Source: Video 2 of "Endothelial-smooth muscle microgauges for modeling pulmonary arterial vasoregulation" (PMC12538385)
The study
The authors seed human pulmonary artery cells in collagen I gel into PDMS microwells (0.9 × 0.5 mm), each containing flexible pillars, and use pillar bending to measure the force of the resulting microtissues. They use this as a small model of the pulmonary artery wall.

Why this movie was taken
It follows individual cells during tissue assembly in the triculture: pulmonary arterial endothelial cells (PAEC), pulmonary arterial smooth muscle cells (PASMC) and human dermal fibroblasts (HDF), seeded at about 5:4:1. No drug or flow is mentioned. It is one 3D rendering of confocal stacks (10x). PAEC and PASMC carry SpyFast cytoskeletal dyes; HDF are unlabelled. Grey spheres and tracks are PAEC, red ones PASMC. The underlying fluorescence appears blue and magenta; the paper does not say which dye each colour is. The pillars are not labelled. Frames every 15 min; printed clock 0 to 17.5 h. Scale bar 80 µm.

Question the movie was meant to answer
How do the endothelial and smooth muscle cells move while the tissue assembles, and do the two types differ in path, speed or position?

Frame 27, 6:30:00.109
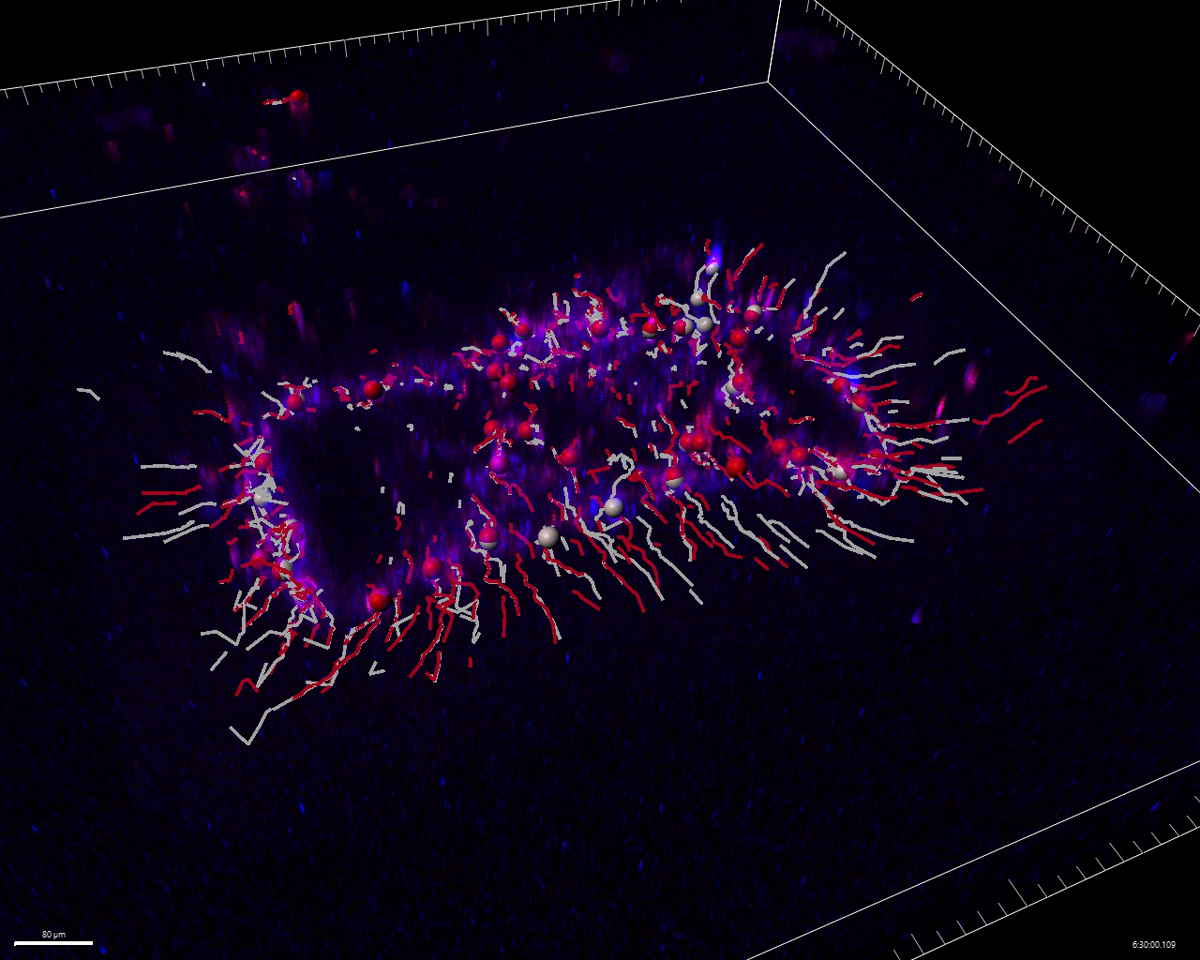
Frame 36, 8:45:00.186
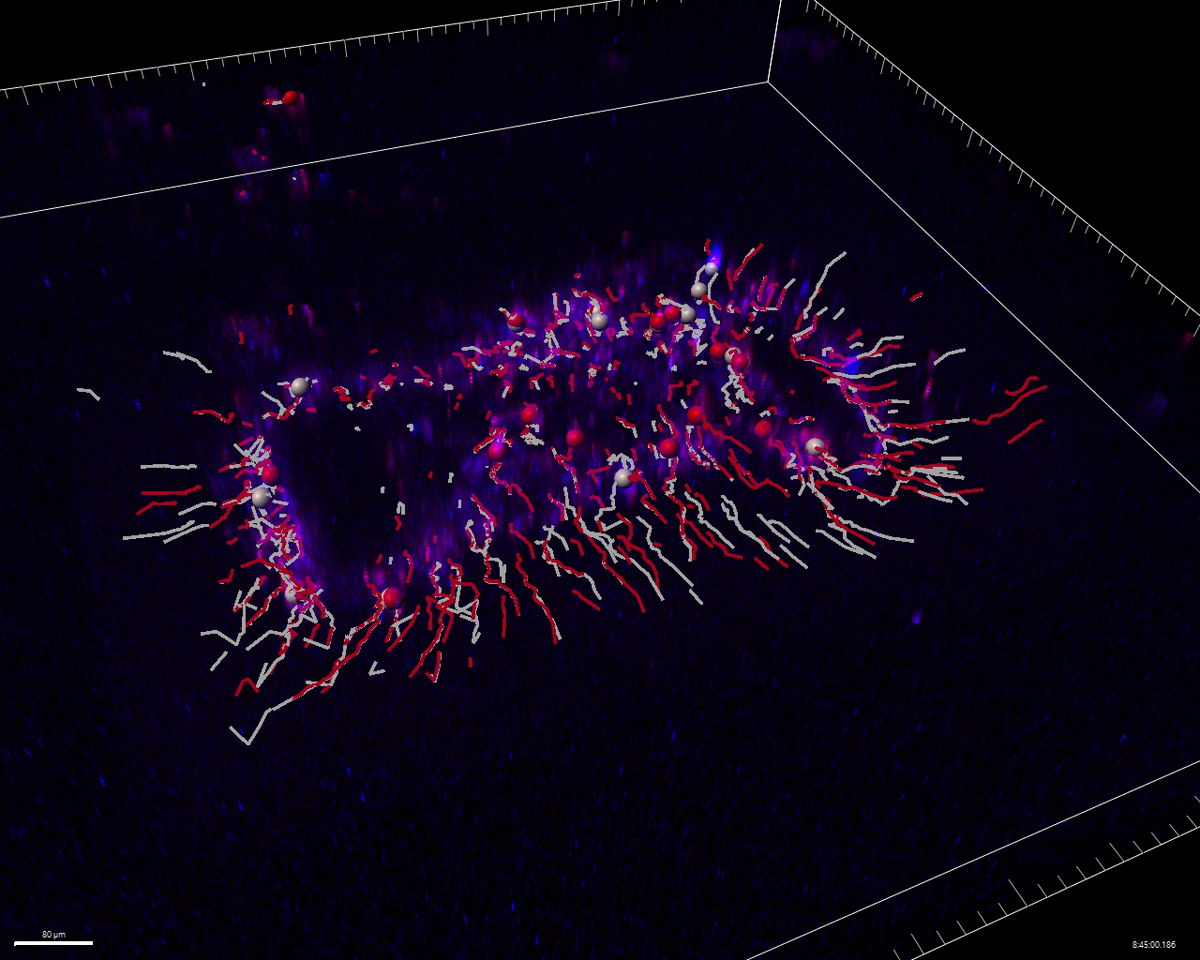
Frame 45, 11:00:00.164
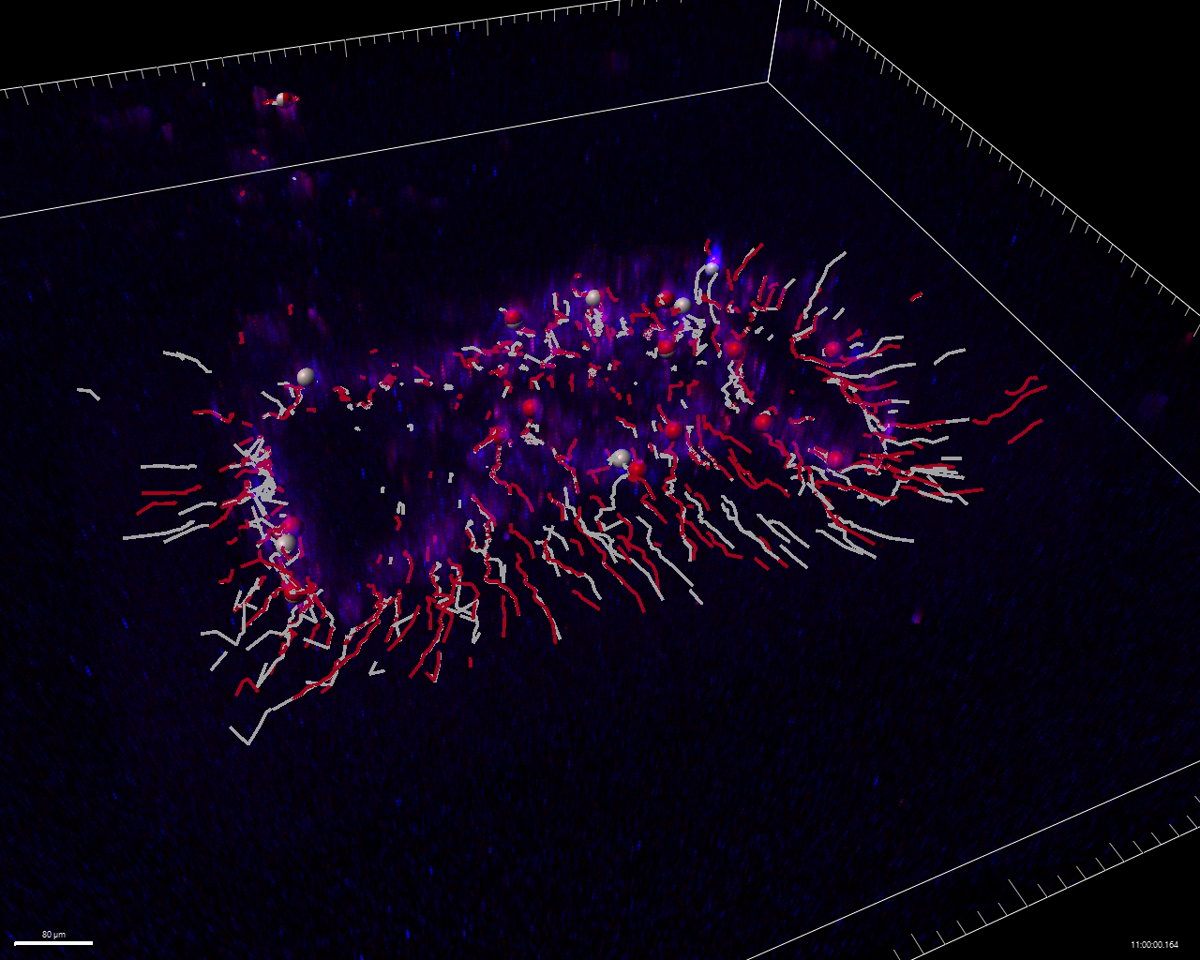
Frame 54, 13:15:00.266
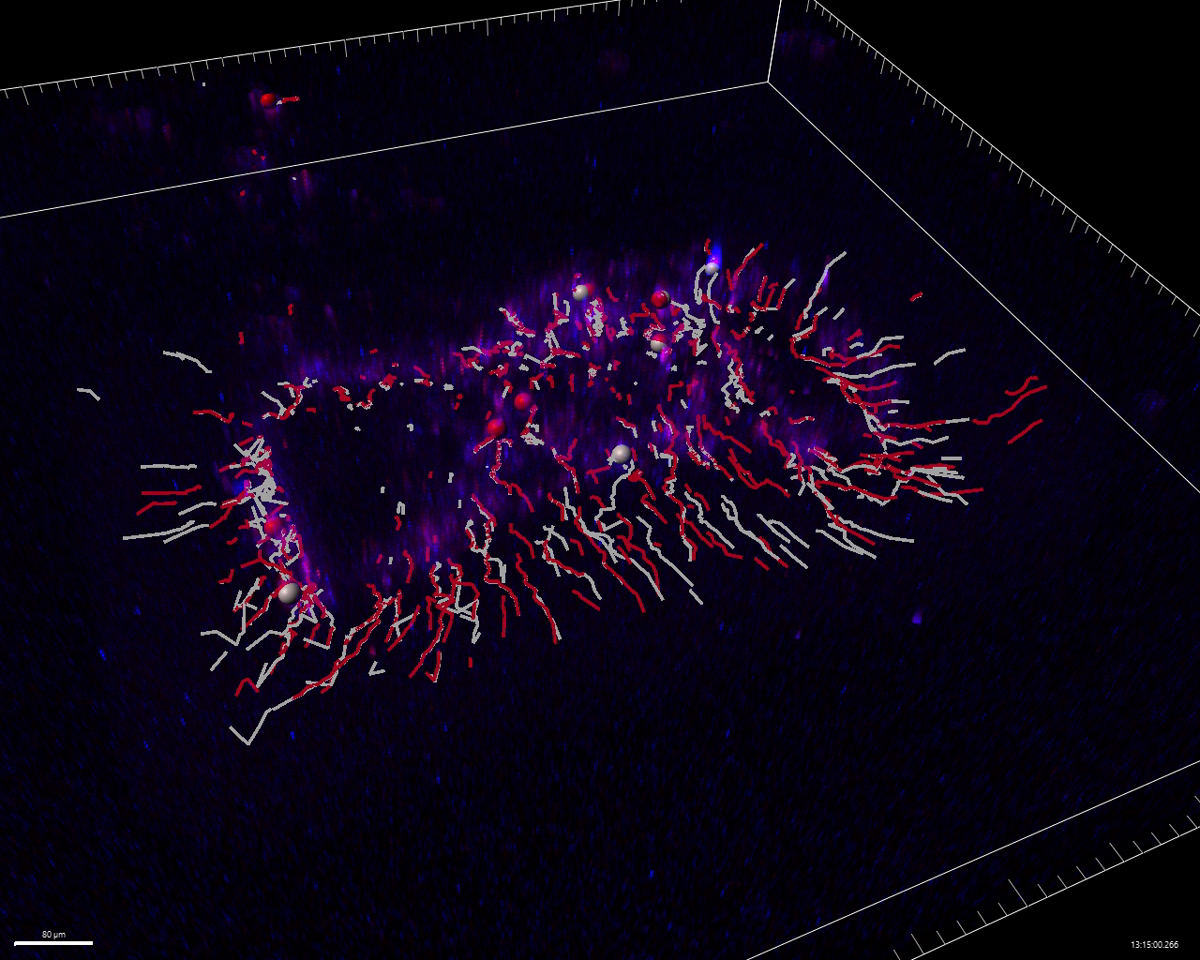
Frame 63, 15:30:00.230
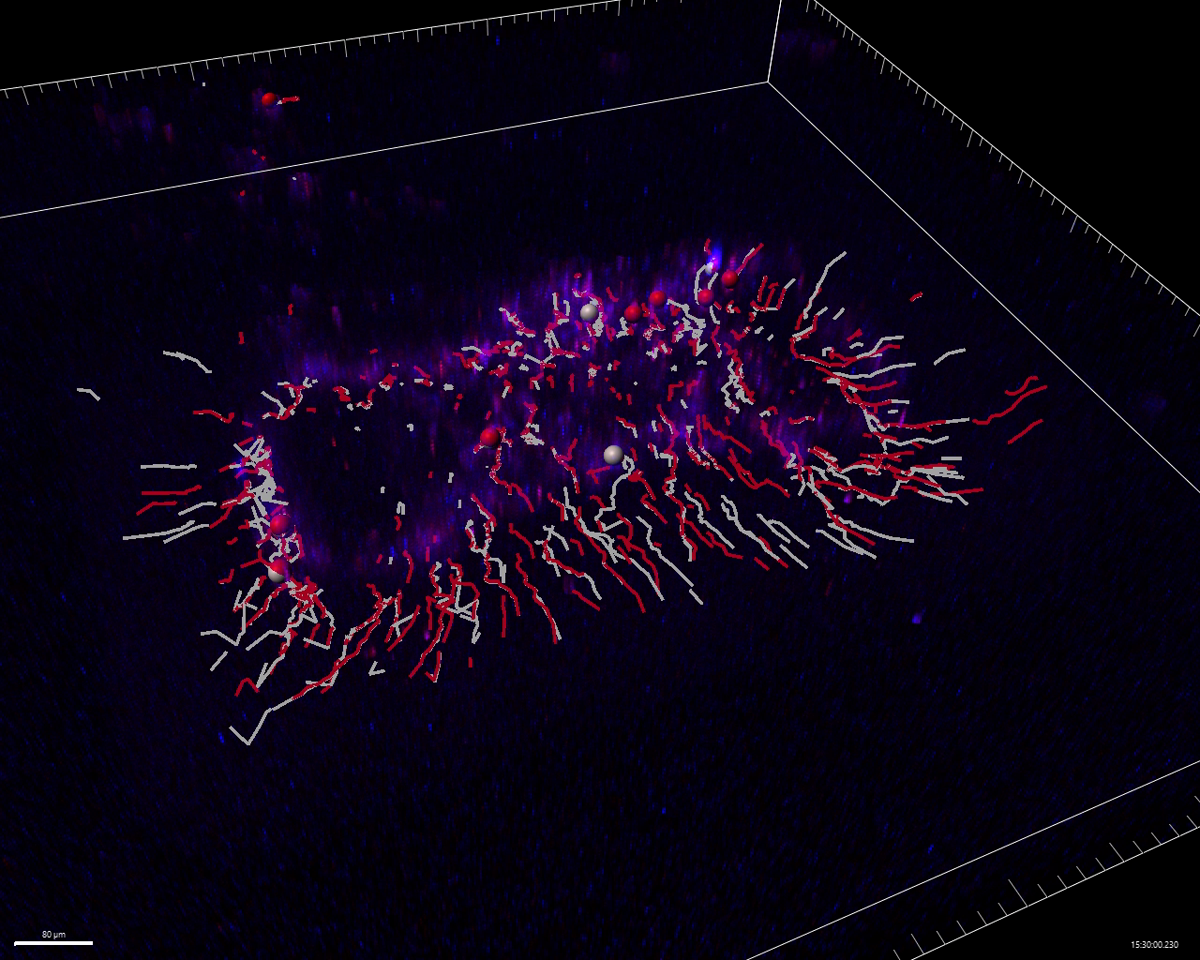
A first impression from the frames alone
Narrowing changes into a common shift of the whole tissue part-way through. Frames: early on opposite margins converge. From about 5:15 the outer rim of the large gap begins moving in the near side's direction, and by 8:45 the far margin moves outward while fluorescence outside the tissue stays put. Inference: the tissue may rise along the pillars, slip, or peel from a surface; an onset after hours of converging suggests release of a restraint. The oblique view cannot separate vertical from sideways motion.

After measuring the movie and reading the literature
The shrinking tissue lifts off the well floor
In the one well filmed in 3D, the little tissue first draws in from its edges and then, from about five to eleven hours, shifts upward along its pillars, which is how such pillar-anchored gels normally come to hang above the well floor.

Not testable here: true height, replicate wells, or height on each pillar. All 3D evidence is one well.

Within that well the reader's observation holds. The tissue first narrows, its far margin moving toward the near one until about frame 15 and then reversing. At frames 21-29 all three followed regions (near margin, far margin, outer rim of the large gap) move up-image, fastest near 6.5-7 h. In frames 21-45, 152 of 175 tissue patches do so. The one usable fixed speck does not move, so this is not drift. Nor is it only fading of deeper cells: positions beyond the old far margin roughly double in brightness on the far left, while the empty floor stays constant.

The reader thought the oblique view could not separate rising from sliding. Roughly, it can, because the drawn box gives each axis. The fitted vertical term grows from about 2 px per 1.5 h before frame 21 to about 5 px in frames 21-45, and stays positive when either axis is turned by 15 degrees. The DIC top view shows no sideways slip and a tissue that loses sharpness while the well edge does not; it has no z axis and may be the same well.

Several results narrow the claim. About 70% of patches already move up before frame 21, so this is a speeding-up, not a switch. A sideways term coexists at frames 27-33, and the vertical fit turns negative at 51-57. The shift is uneven, with the far middle moving least, so some change of shape is likely. Far-side spheres show no significant rise.

The physical rise is therefore inferred, with good support; its cause is untested. 'Release of a restraint' has no specific support, since no step is seen. Continued compaction toward the anchored pillar caps suffices.

The paper does not discuss the rise in the passages read, but Fig. S5C pictures it from the side and Fig. S4 draws a suspended tissue as the end state. PMC5001707 already states that microtissues contract around posts within 12 h and hang up to 75 um above the substrate. Movement up pillars, and its effect on force readings, is published for heart tissues.

What is left is approximate timing in one well, and a caution: force computed during assembly with one stiffness may mix height with contractility. Even that is only partly matched in time, since the published force climbs most when the lift is nearly over.

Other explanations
1) Sideways slip alone: about 4%. Wrong direction in 4/4 windows and no slip in DIC; but a sideways component is present at frames 27-33, so a mixed motion is not excluded. 2) Stage, focus or render drift: about 2%; 1/1 usable speck fixed. 3) Dimming of deeper cells as the whole cause: about 3%; overall signal fades, but new positions brighten against a flat floor background. Dimming may still alter the size of the late shift. 4) Change of shape (the tissue rounding up, or its underside moving more than its top) instead of the whole body rising: about 6%; supported by the uneven shift between regions. Within the best explanation, a sudden peel from the floor is about 15%: there is faster motion for 2-3 h but no step.

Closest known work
Nearest: PMC5001707 (opened): fibroblast collagen microtissues on PDMS posts are said to contract around posts within 12 h and so be suspended up to 75 um above the substrate. Same kind of device, end state and time scale; differs in cells, four posts, and no time course in the passages read. PMC12683227 (opened): heart tissues move up straight pillars, and height changes the force inferred; differs in cells and days-long scale. PMC7181791 (opened): wells designed so that cardiac rings move upward during compaction; force depends on vertical position. PMC9911700 (opened; text only): side-view schemes of compaction, suspended tissues. Left as new: only the approximate timing in one triculture well.

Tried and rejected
Matching DIC fluorescence to the 3D view to learn whether it is the same well: four flips gave 0.50-0.54, no decision; a longer version returned nothing. Floor noise and one small point failed as fiducials; the top-left cells were usable only loosely, with one -8 px sideways jump. The gap's near edge gave no clean dimming test and was not used. Late tracking of outer rim and right end was discarded as erratic. Two-phase separation in frames 9-15 is not resolved: the vertical term there runs from -2.5 to 2.5 px under perturbation. No micrometre height is quoted.

